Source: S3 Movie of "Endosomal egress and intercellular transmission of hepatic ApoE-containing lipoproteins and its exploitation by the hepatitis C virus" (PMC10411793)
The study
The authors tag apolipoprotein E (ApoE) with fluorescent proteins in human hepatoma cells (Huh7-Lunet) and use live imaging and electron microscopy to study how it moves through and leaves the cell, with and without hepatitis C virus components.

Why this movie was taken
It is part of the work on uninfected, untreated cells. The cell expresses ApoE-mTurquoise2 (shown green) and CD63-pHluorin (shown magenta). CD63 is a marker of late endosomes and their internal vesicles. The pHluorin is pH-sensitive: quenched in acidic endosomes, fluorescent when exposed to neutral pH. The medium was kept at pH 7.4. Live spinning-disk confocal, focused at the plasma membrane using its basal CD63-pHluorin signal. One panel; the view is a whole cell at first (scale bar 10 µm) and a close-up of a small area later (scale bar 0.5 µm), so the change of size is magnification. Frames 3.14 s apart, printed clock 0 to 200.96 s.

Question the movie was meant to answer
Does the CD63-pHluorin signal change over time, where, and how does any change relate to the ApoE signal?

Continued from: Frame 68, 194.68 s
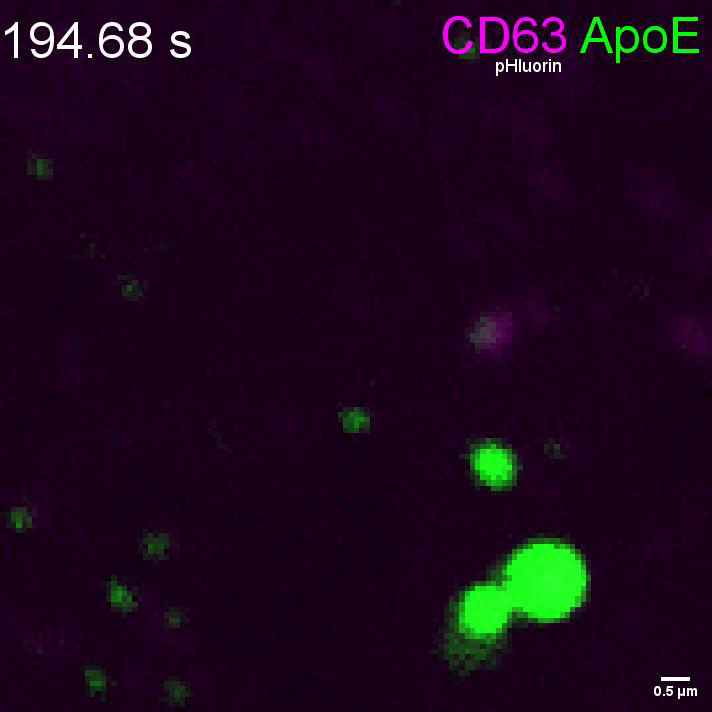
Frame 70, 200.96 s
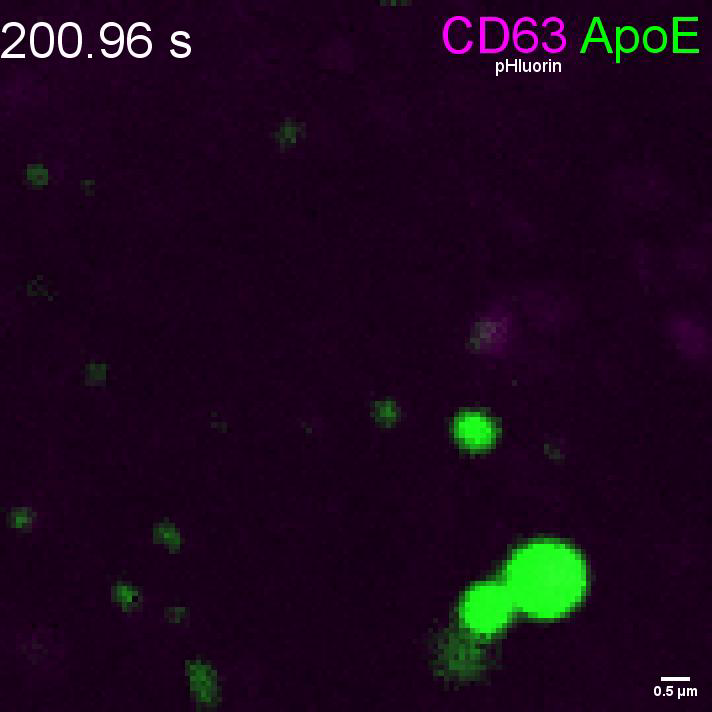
The endosome ends the movie nearly dark in CD63, with no fourth flare. Its pHluorin fades slightly further by 200.96 s, while the distant CD63 patch persists. Over the movie, three bright phases at one site suggest an endosome that fused and repeatedly opened and partly resealed, rather than emptying in one burst. ApoE still marks the same site but is now weak. Some is therefore probably retained. Its decline alongside CD63 is larger than bleed-through should cause and is not expected from acid, so it could reflect gradual release or the endosome leaving the focal plane. The movie supports ApoE being in or tightly attached to a CD63 endosome, but does not show ApoE leaving the cell.

ApoE traffic continues independently. The detached body keeps approaching at about 0.1 µm/s, reaching about 1.7 µm from the endosome, still CD63-dark. Farther away, two small ApoE puncta close from about 1.4 to 0.9 µm apart, then probably meet as one elongated structure, either touching or fusing. The dim body beside the two large ones shifts slightly outward and becomes more exposed.

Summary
This hepatoma cell carries ApoE in many compartments: a dense central cluster (probably Golgi and nearby endosomes), large rounder bodies, and small carriers making apparently motor-driven runs. Acid in late endosomes quenches CD63-pHluorin, so a pore opening to the pH 7.4 medium should light it up. One ApoE-associated endosome showed only a weak CD63 trace at first, then brightened sharply between 18.84 and 21.98 s and stayed bright until about 63 s. It faded over about 10 s, partly rebounded at 84.78 s, flared again at 109.90 s, and rose a third time at 131.88 s, staying bright until 169.56 s. The whole field then jumped between two frames, so the drop by 172.70 s is partly unexplained; afterwards CD63 faded slowly and was nearly dark by 200.96 s. CD63 stayed compact, as expected if intraluminal vesicles were held at the opening. The second and third flares raised CD63 two- to threefold but ApoE only by about a quarter, which suits renewed neutralization better than focus. The recoveries suggest fusion with a pore that repeatedly narrowed or resealed, letting the lumen re-acidify, although successive fusions of adjoining endosomes remain possible. ApoE persisted throughout at the same site, while nearby large ApoE bodies stayed CD63-dark.

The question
The movie answers this partly. CD63-pHluorin clearly changes, at one site about 1 µm across near the plasma membrane: dim at 12.56 s, bright at 37.68 s, weak at 125.60 s, bright again from 135.02 s, dimmer at 172.70 s and almost gone at 200.96 s. The surrounding surface CD63 changes little except for the jump at 172.70 s. ApoE overlaps this site before and during the bright phases and remains when CD63 dims. Its small sideways offset is mostly optical, since the large ApoE bodies and another movie of this study show the same one, so ApoE and CD63 largely coincide. ApoE also tripled during the first opening, too much for bleed-through, probably because the endosome came up to the membrane. This supports ApoE being in, or tightly attached to, a late endosome that probably fused. ApoE release is not shown. ApoE does fall with CD63 at the end, which acid should not cause because mTurquoise2 is half-quenched only near pH 3.1 (PMC3487735), so gradual release or movement out of focus are the main explanations. This is one event in one cell.

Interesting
1. The endosome brightened repeatedly at one site. This could mean a flickering fusion pore that releases vesicles in portions. Confidence is moderate, since focus changes, separate fusions, or merging with neutral vesicles inside the cell (PMC5839777) could contribute. Tagging CD63 with both pHluorin and a pH-insensitive protein, with brief acid pulses in the medium, would separate re-acidification from vesicle loss and show whether the lumen is open.

2. An ApoE punctum stayed against the endosome, sat at the tip of a CD63 tail at 153.86-160.14 s, trailed a faint ApoE strand at 163.28 s and was clearly apart by 166.42 s. It then probably stayed in view about 3 µm away, as an intracellular carrier would. ApoE might be sorted out of an endosome by a tubule or an attached carrier as well as by fusion. Confidence is low, because the punctum had no visible CD63. Faster super-resolution imaging, correlative electron microscopy and motor inhibition could test this.

3. Large ApoE bodies touched without completing fusion; one docked by 175.84 s and separated by 185.26 s. They may be tethered acidic endosomes: in another movie of this study most ApoE bodies carry CD63-mCherry, so hidden CD63 is likely here. The detachment is clear, but their identity is not. Ammonium chloride would reveal hidden CD63, and photobleaching could test content exchange.

